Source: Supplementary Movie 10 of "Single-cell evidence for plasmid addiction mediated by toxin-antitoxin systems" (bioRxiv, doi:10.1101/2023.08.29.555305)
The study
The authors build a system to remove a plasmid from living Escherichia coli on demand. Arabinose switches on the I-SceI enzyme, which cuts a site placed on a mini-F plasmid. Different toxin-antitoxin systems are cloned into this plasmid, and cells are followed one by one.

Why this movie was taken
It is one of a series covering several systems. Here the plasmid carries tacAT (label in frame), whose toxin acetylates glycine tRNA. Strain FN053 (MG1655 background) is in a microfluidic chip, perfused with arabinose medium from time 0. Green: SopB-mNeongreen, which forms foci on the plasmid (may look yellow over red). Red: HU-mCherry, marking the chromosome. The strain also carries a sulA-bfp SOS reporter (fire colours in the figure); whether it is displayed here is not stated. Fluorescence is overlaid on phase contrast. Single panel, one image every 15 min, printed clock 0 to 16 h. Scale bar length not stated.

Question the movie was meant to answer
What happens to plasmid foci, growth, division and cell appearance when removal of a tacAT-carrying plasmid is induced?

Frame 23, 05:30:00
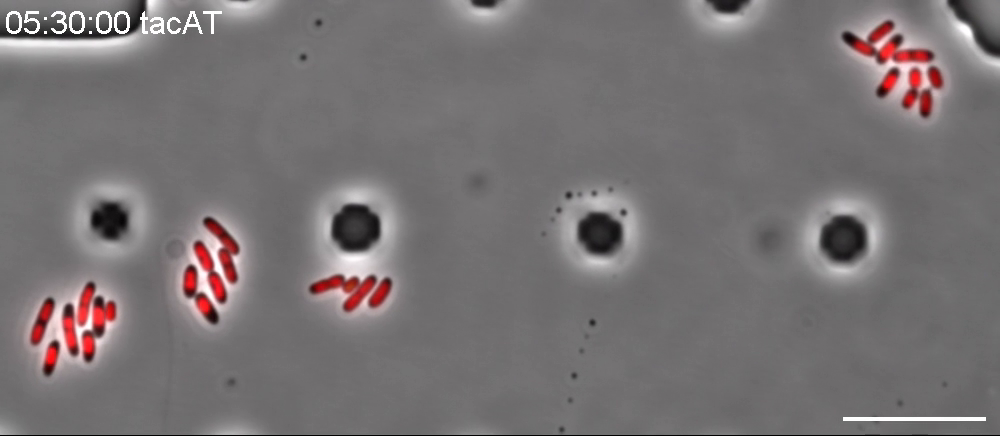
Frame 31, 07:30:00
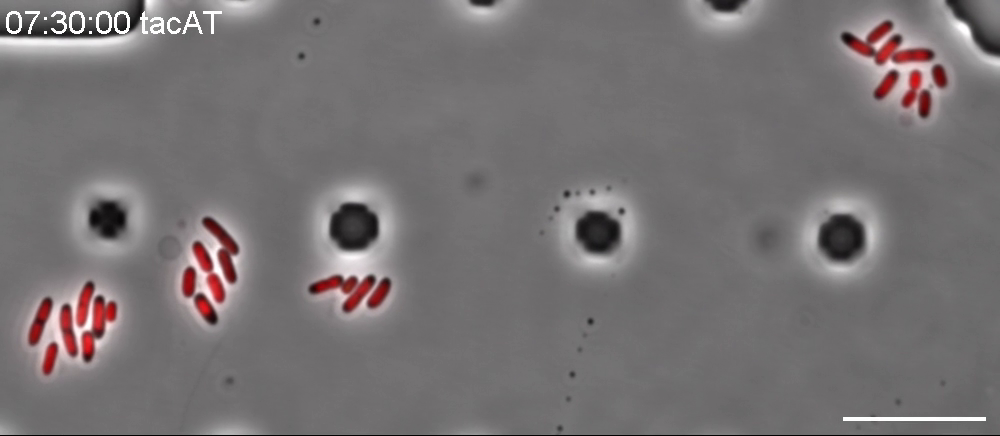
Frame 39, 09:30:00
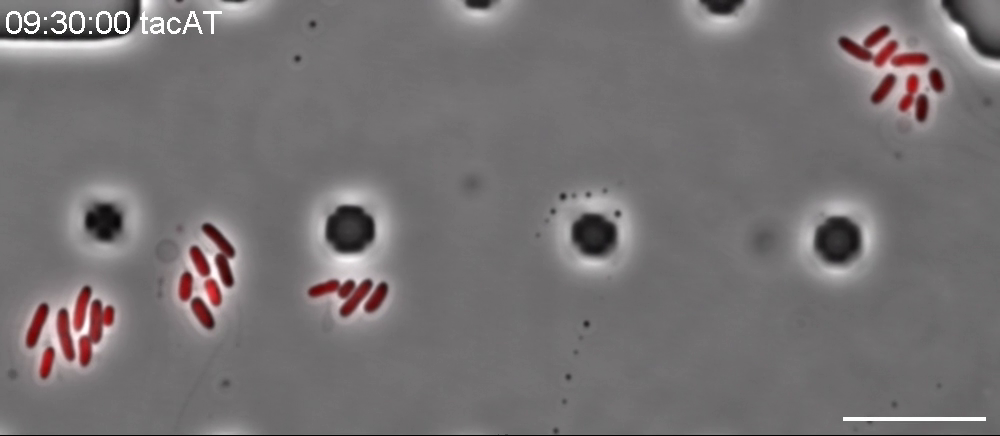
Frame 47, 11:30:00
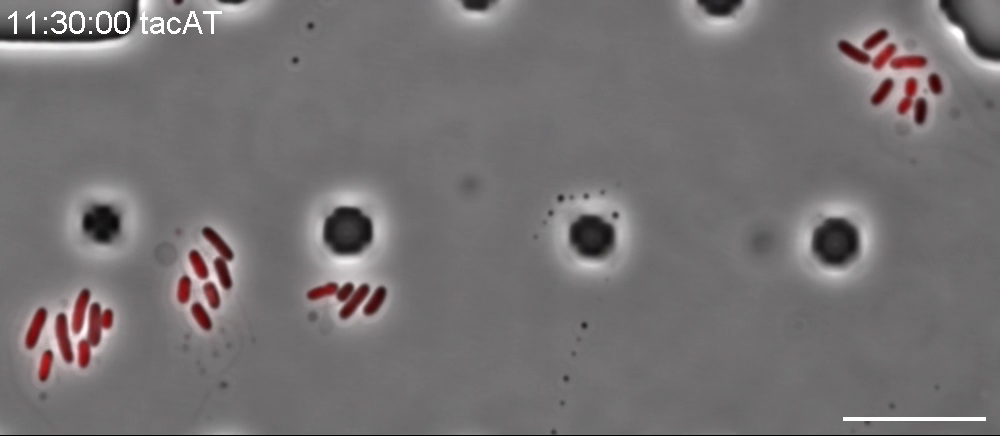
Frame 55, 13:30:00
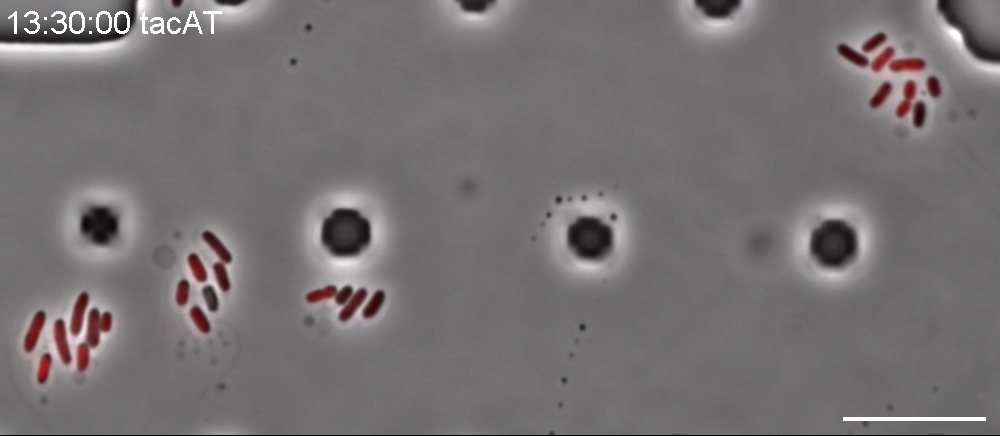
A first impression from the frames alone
A pale body swells beside arrested cells to nearly two cell widths in under an hour, then stays stable for about ten hours. A pale round body is present at 05:15, enlarges until about 06:00 and then holds its size and place to 16:00 without bursting. It begins while neighbouring cells still enlarge and have compact nucleoids, so it starts near the onset of arrest and not as late decay. Growth in place followed by a fixed size suggests osmotic swelling of a membrane compartment that reaches equilibrium or detaches. It has no evident HU and very low phase contrast, so it probably holds little cytoplasm. Envelope blebbing is not an obvious direct consequence of acetylated glycyl-tRNA. Inference: an outer-membrane bleb is more likely than a cytoplasmic one. No neighbouring cell visibly collapses at 05:15, and its parent is unidentified.

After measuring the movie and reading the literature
Pale bubble beside toxin-arrested bacteria, already reported
In one group of arrested bacteria that were losing a tacAT plasmid, a pale, smooth bubble about two cell widths across formed within about an hour and lasted ten hours; the authors' own figure already marks this very bubble as blebbing, and neither what it is made of nor what caused it was tested.

First, what could not be tested: there is no membrane marker, no empty-vector movie was examined, and there is no dead-toxin or drug-arrest control. Cause and composition stay open.

When cells lose a tacAT plasmid, they stop dividing. The first reader noticed a pale round body swelling beside one arrested group. It is real, as one measured body in one of four groups. Nothing is there at 05:00. At 05:15 a small disc appears; its fitted radius goes 7.5, 10, 11.5, 12 px over four frames, then stays at 12-12.5 px to 14:45 and 11.5 px at 16:00. That is about two cell widths. It is faint and circular, with no displayed HU or SopB signal above its surroundings.

Three measurements go against the first reading. The centre moved 9 px away from the colony during growth. The body does not visibly touch a cell: the gap widened from 7 to about 12 px. And a cell did shrink: an inner, non-adjacent one lost 21% of its area as the body grew, against a median gain of 5% in 16 cells, and later became a ghost. Two others had shrunk by 08:45, so this does not identify a parent.

A sphere of this size needs roughly one whole cell's surface (1.1-1.5 by a check, about 0.9 with a generous cell outline), yet the closest cell keeps its size. A simple bleb of one intact neighbour is therefore strained. A thin thread is measurable near it only from 05:00 to 05:30, in this single event; flow could equally have moved it.

By eye, later bodies lie beside two of the three other groups. Of five other movies, phd-doc and higBA show pale bodies; vapBC and hok-sok do not convincingly; ccdAB is uninformative. My automatic counter failed, so there are no frequencies. Absence in one vapBC movie is weak evidence that arrest alone is not enough, and a different, overproduced VapC does cause blebs.

The source already has the finding. Its text reports blebbing-like protrusions for phd-doc, higBA and tacAT and suggests disturbed envelope homeostasis. In Fig 5C a blue 'blebbing' arrow points at this exact body at 8 h; the published version repeats this. Supplementary Fig 5, also cited, was not among the files and remains unread.

Verdict: a confirmed observation, most likely a shed membrane vesicle; 'outer membrane' and 'osmotic' remain inference. What is left is one growth curve, an apparent detachment, a rough membrane budget and one coincident thread. Interest is low.

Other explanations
1. Vesicle built from, or joined to, the thin thread seen 05:00-05:30 (about 0.2, overlaps with the best explanation). For: timing in 1 of 1 event; bead-tipped threads near pale bodies in phd-doc. Against: the junction is not resolved, flow may simply have moved the thread, and threads reappear elsewhere in the movie without a new body of this size. 
2. Cytoplasmic or inner-membrane bubble, for example from the shrinking inner cell (about 0.15). For: x0.79 in the same frames. Against: about 46 px away, HU kept for hours, no HU in the body, two other cells shrink later without such timing. 
3. Gas bubble or debris (about 0.1). For: no label, no contact with a cell, and no empty-vector movie, so the reader's refutation test is not met. Against: growth then ten hours of stability, low contrast without a refractile ring, similar bodies near cells in tacAT and phd-doc but not vapBC. 
4. Display, drift or compression artefact (under 0.02): present in 44 frames and moving with the pillar. 
5. General effect of translation arrest or of the medium (open): chloramphenicol 20 ug/ml is in the medium, with resistance on pSce by its CmR cassette. Against: no body seen in 1 vapBC movie. One movie is weak evidence.

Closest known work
Nearest: PMC10899753 (opened by passages; published version of the source): same colony type, same blebbing statement and legend; no kinetics or composition in the passages read. 
PMC4963828 (opened by passages): overproduced Streptomyces VapC gives E. coli with one to three nucleoid-free phase-contrast blebs in almost all cells, reversible. Same: nucleoid-free blebs from a type II toxin. Different: overexpression, on the cells, reversible, another toxin. It also counts against reading the absence in the vapBC movie as a property of VapC toxins. 
PMC12153307 (opened by passages): amino acid starvation of Francisella gives outer-membrane bulges, tubes and released vesicles. Same: tubes and vesicles under starvation. Different: species, electron microscopy, inner membrane also enters tubes. 
PMC8687657, PMC12448975, PMC8289217, PMC4942678: search abstracts only, not opened. 
Left as new: one growth curve, the apparent lack of attachment, a rough membrane budget and one thread coincidence.

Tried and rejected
First automatic tracker locked onto a cell; replaced by an edge fit whose circles were checked on images. Whole-field registration jumped in first and last frames, so positions refer to the nearby pillar. The automatic blob counter failed: 126 'blobs' at frame 10, before any body, so no frequency is claimed and movie comparisons are by eye and unblinded. Empty-vector control not obtained. Earlier wording that the vesicle needs more than one cell's surface was narrowed to roughly one. The general claim that TacT and Doc cells shed threads that make vesicles was dropped. Scale bar meaning is inferred.

